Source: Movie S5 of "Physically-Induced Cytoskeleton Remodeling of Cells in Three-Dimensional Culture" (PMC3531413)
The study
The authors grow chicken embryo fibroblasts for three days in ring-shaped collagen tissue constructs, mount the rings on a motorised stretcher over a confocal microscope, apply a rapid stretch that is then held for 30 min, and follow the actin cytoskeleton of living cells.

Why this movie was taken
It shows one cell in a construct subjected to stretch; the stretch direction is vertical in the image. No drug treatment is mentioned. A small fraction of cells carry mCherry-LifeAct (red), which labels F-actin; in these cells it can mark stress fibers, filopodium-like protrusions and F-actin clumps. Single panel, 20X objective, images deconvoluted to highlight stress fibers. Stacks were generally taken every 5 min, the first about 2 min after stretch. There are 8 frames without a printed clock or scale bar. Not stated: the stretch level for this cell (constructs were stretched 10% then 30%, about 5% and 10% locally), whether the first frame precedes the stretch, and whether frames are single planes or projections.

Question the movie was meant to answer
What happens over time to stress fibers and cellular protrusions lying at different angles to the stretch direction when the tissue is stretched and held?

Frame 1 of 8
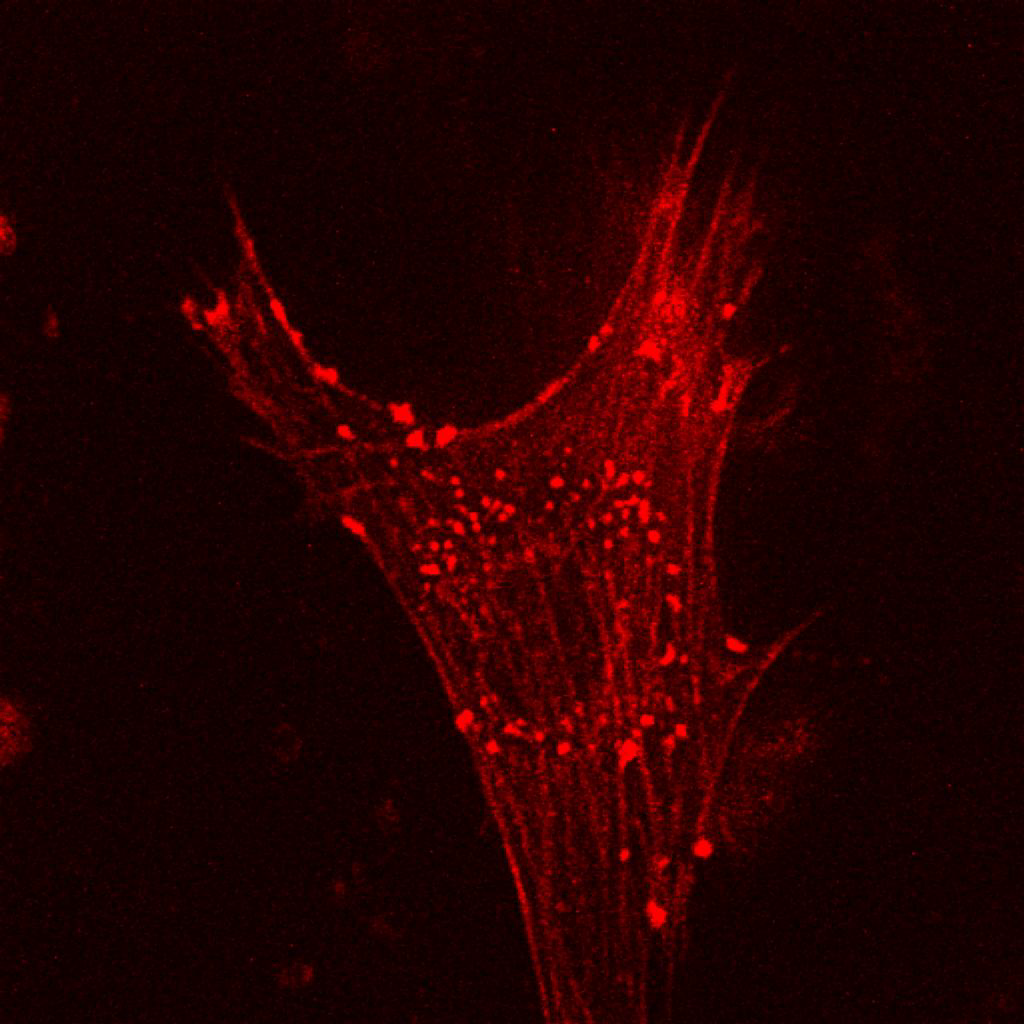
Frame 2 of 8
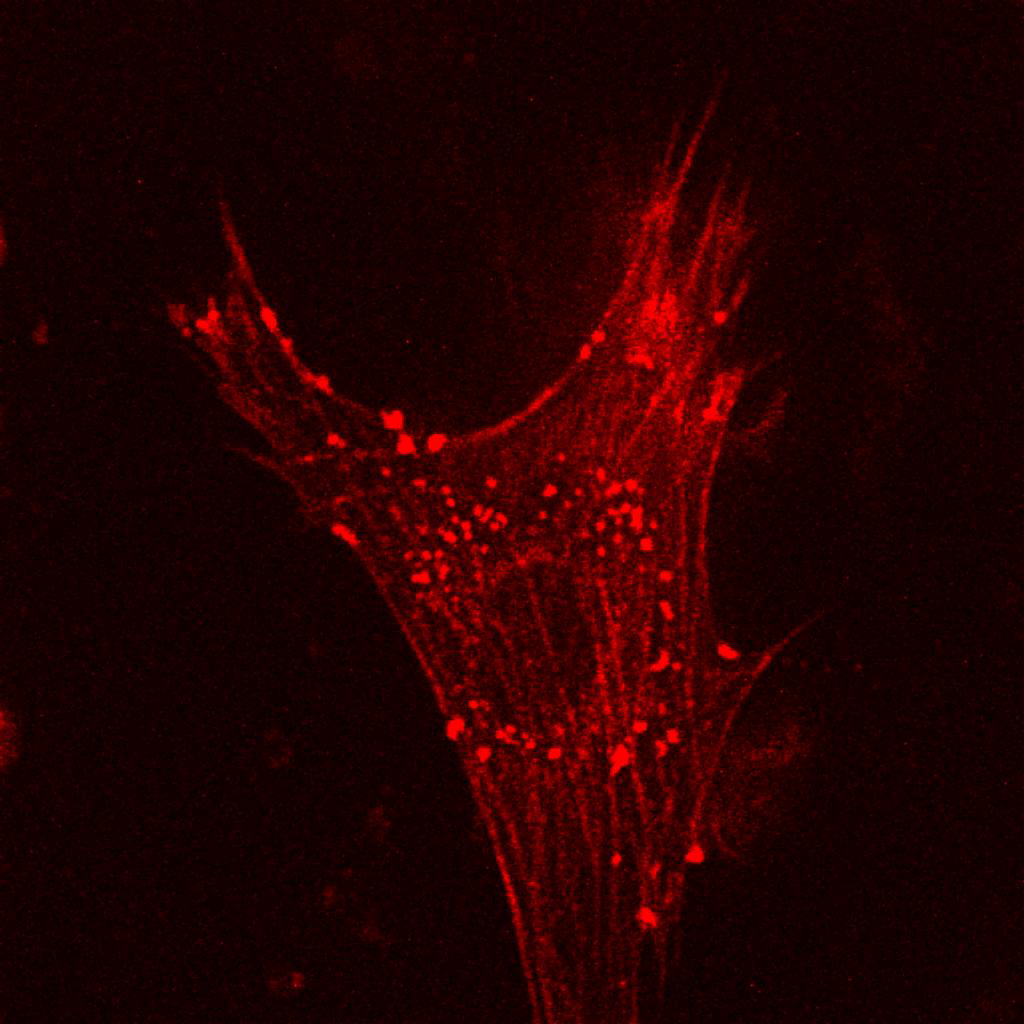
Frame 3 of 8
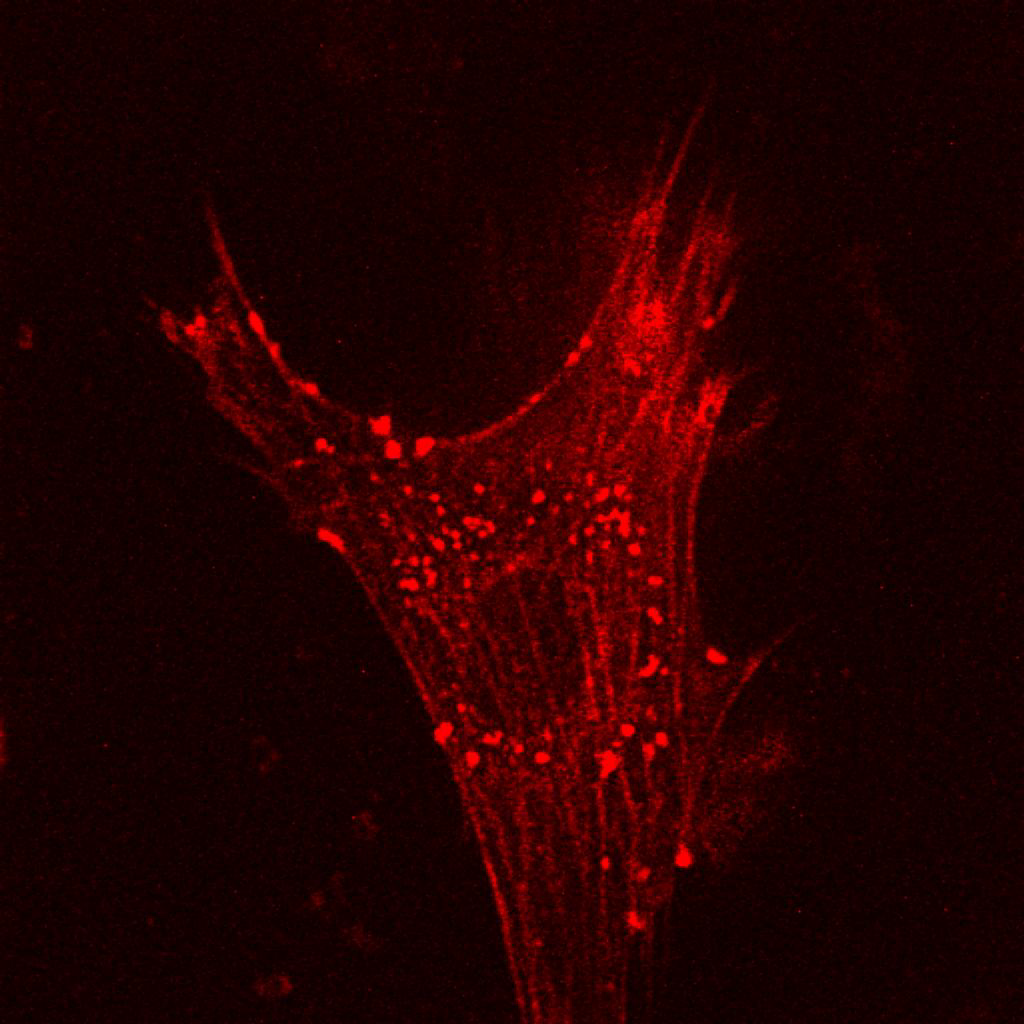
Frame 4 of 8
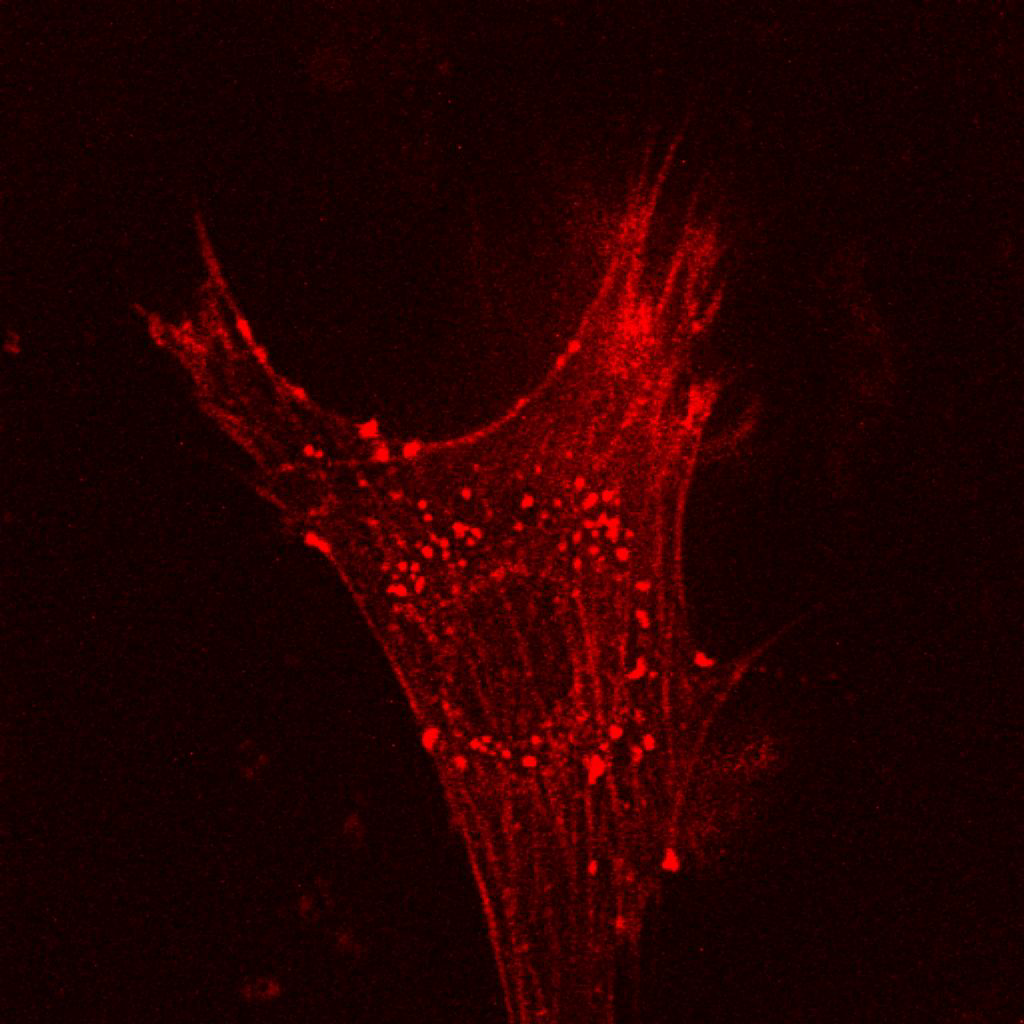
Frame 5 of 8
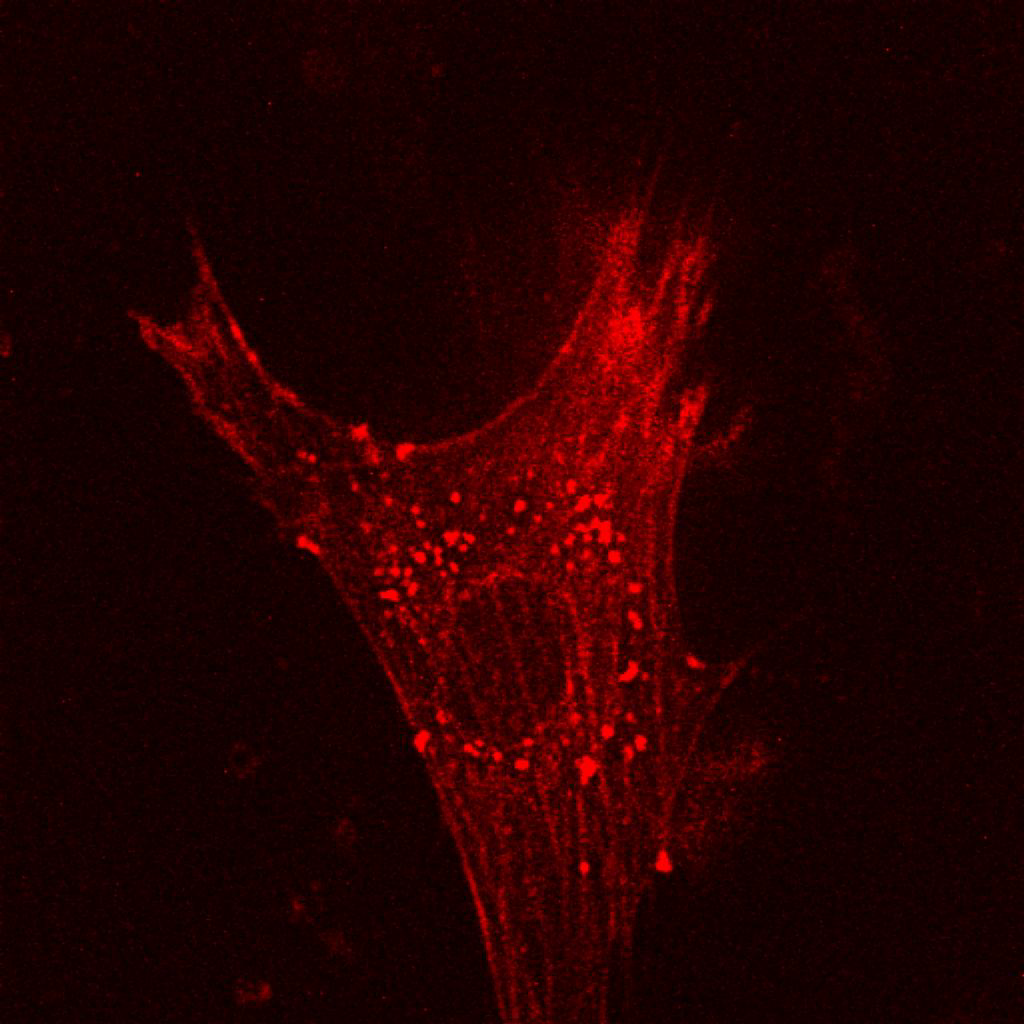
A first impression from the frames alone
The cell centre shortens by about 10% along the stretch axis without widening, while the tissue around it hardly changes. Individually recognisable clumps above and below the nucleus approach each other in every interval, by about 1% at first and 2-3% later. Crosswise clump spacing and neighbour spacing stay nearly constant. Through frame 5 the upper clumps move away from the arc, so the shortening is local to the cell centre. The background describes fiber and protrusion responses, not a slow internal compaction under a held stretch. Possible causes are myosin-driven contraction between anchored ends, elastic recoil of the nucleus and cytoplasm as the axial fibers beside and over the nucleus weaken, or tilt out of the plane. The lack of crosswise widening means that a constant-volume centre would have to thicken in depth, which could also raise the nucleus relative to the optical section. The cause is inference.

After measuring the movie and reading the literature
Cell middle shortens while surrounding tissue stays still
In one filmed connective-tissue cell whose actin cables fade, the middle of the cell slowly shortens in the image by about a tenth along the stretch direction, although the gel around it barely moves; why it does so is untested.

What could not be tested comes first: there are no z-stacks, no drug movie of such a cell and no unstretched cell of this kind, so cause, thickening and the role of stretch stay open. The one test of a link to stretch that could be run went against it. In Movie S1 the surroundings lengthen by 4.8% between the first two frames; in S5 no interval shows such a step. The stretch may precede frame 1.

What is seen, in one of one cell, is this. Bright actin clumps lie above and below the nucleus. Forty-six of them, tracked through all eight frames, show the core shortening in every interval, to 9% by affine fit or 11% by the distance between groups, with less than 1% change in width. Landmarks outside the cell body shorten by only 0.8%. The first reader's observation is therefore confirmed in the image plane.

The place is roughly central at first. By frame 5 the upper clumps have moved away from the nearly still arc, and the lower right ones have moved up; the lower left ones barely move. Later the arc and the one trackable tail clump also move inward. The dark nuclear area shortens by about 7%, by a rough measurement.

Several measurements go against a simple reading. A shear term grows, so the motion is not purely axial. More than half of the affine shortening comes at or after frame 6, when the section shifts from basal fibers to mid-nucleus and the surroundings widen by about 1%. Shortening also runs while fibers still look intact, so recoil after fiber loss cannot explain its start. The unstretched S2 cell shows about 3% with few tracks, and none of the four other tracked movies shows a shortening of this size.

The best explanation is inward retraction of the cell by contraction, recoil or both (about 55%). Tilt, bending or rounding of the cell alone is the main rival (about 25%). Uniform tilt is disfavoured by frame 5, since the upper group by itself is not shortened while the core is.

The source paper states that the cell of Fig. 2A shortened along the stretch direction and that several cells constricted slightly, but in another cell that gained fibers and without internal strain. Related papers opened do not report this measurement in the passages read. What is left as new is a measured internal shortening, against its surroundings, in one fiber-losing cell: a new case of a known kind, of modest interest.

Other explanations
1) Out-of-plane tilt, bending or rounding of the cell alone: ~25%. For: section change and dimming of clumps; surround pose step at frame 6. Against: from a level start 9-11% needs about 25 degrees; whole-tissue tilt is excluded because the surround shortens <1%; a uniform tilt should shorten each part alike, yet by frame 5 the upper group alone is at 1.002+-0.018 while the whole core is at 0.965+-0.004 (the group error makes this a moderate test). Bending around the nucleus is not excluded.
2) Transport of vesicle-like clumps towards the nucleus: ~8%. Against: rms after affine fit 4.9 px against 23 px closing distance, and no crosswise gathering. That the puncta may be vesicles is inference.
3) Imaging stress or spontaneous change as sole cause: ~10%; S2 shows ~3% without stretch. May co-exist with the leading explanation.
4) Matrix recoil: excluded as main cause (0.8%).
5) Registration, splice or magnification artefact: ~2%; crosswise scale of the core and the surround stay nearly constant.

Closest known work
Nearest, opened: PMC3531413 (source). Same: cells shorten along the stretch axis during the hold. Different: another cell, whole-cell length, fibers forming rather than fading. Left as new: a measured internal strain in the S5 cell, with the surround as reference, in a cell that is losing fibers.
PMC7596055 (opened, passages): 2D epithelial cells under cyclic stretch and release; cytoplasm and nucleus elongate and the nucleus partly recovers after release, linked to perinuclear cap fibers. Stretch removed, 2D, cap fibers largely persist.
PMC7203149 (opened, passages): stretch-induced actin depolymerization, softening and lengthening of 3D microtissues under cyclic stretch; no strain within a cell in the passages read.
Search hits not opened: PMC5730574, PMC4714978, PMC3151273.

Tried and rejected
First set of background landmarks was offset by the 20 px title bar and was redone (a check replaced by). The 'lefts' landmark left the field in frames 4-6 and corrupted the first fit; dropped. Automatic cell-width measurement failed because the threshold crossed inner gaps; not used. Looked for the applied stretch in S5 and found none, though the measurement finds it in S1. Looked for the effect in S1, S2, S4 and S6: none at this size. Literature searches gave no direct match.

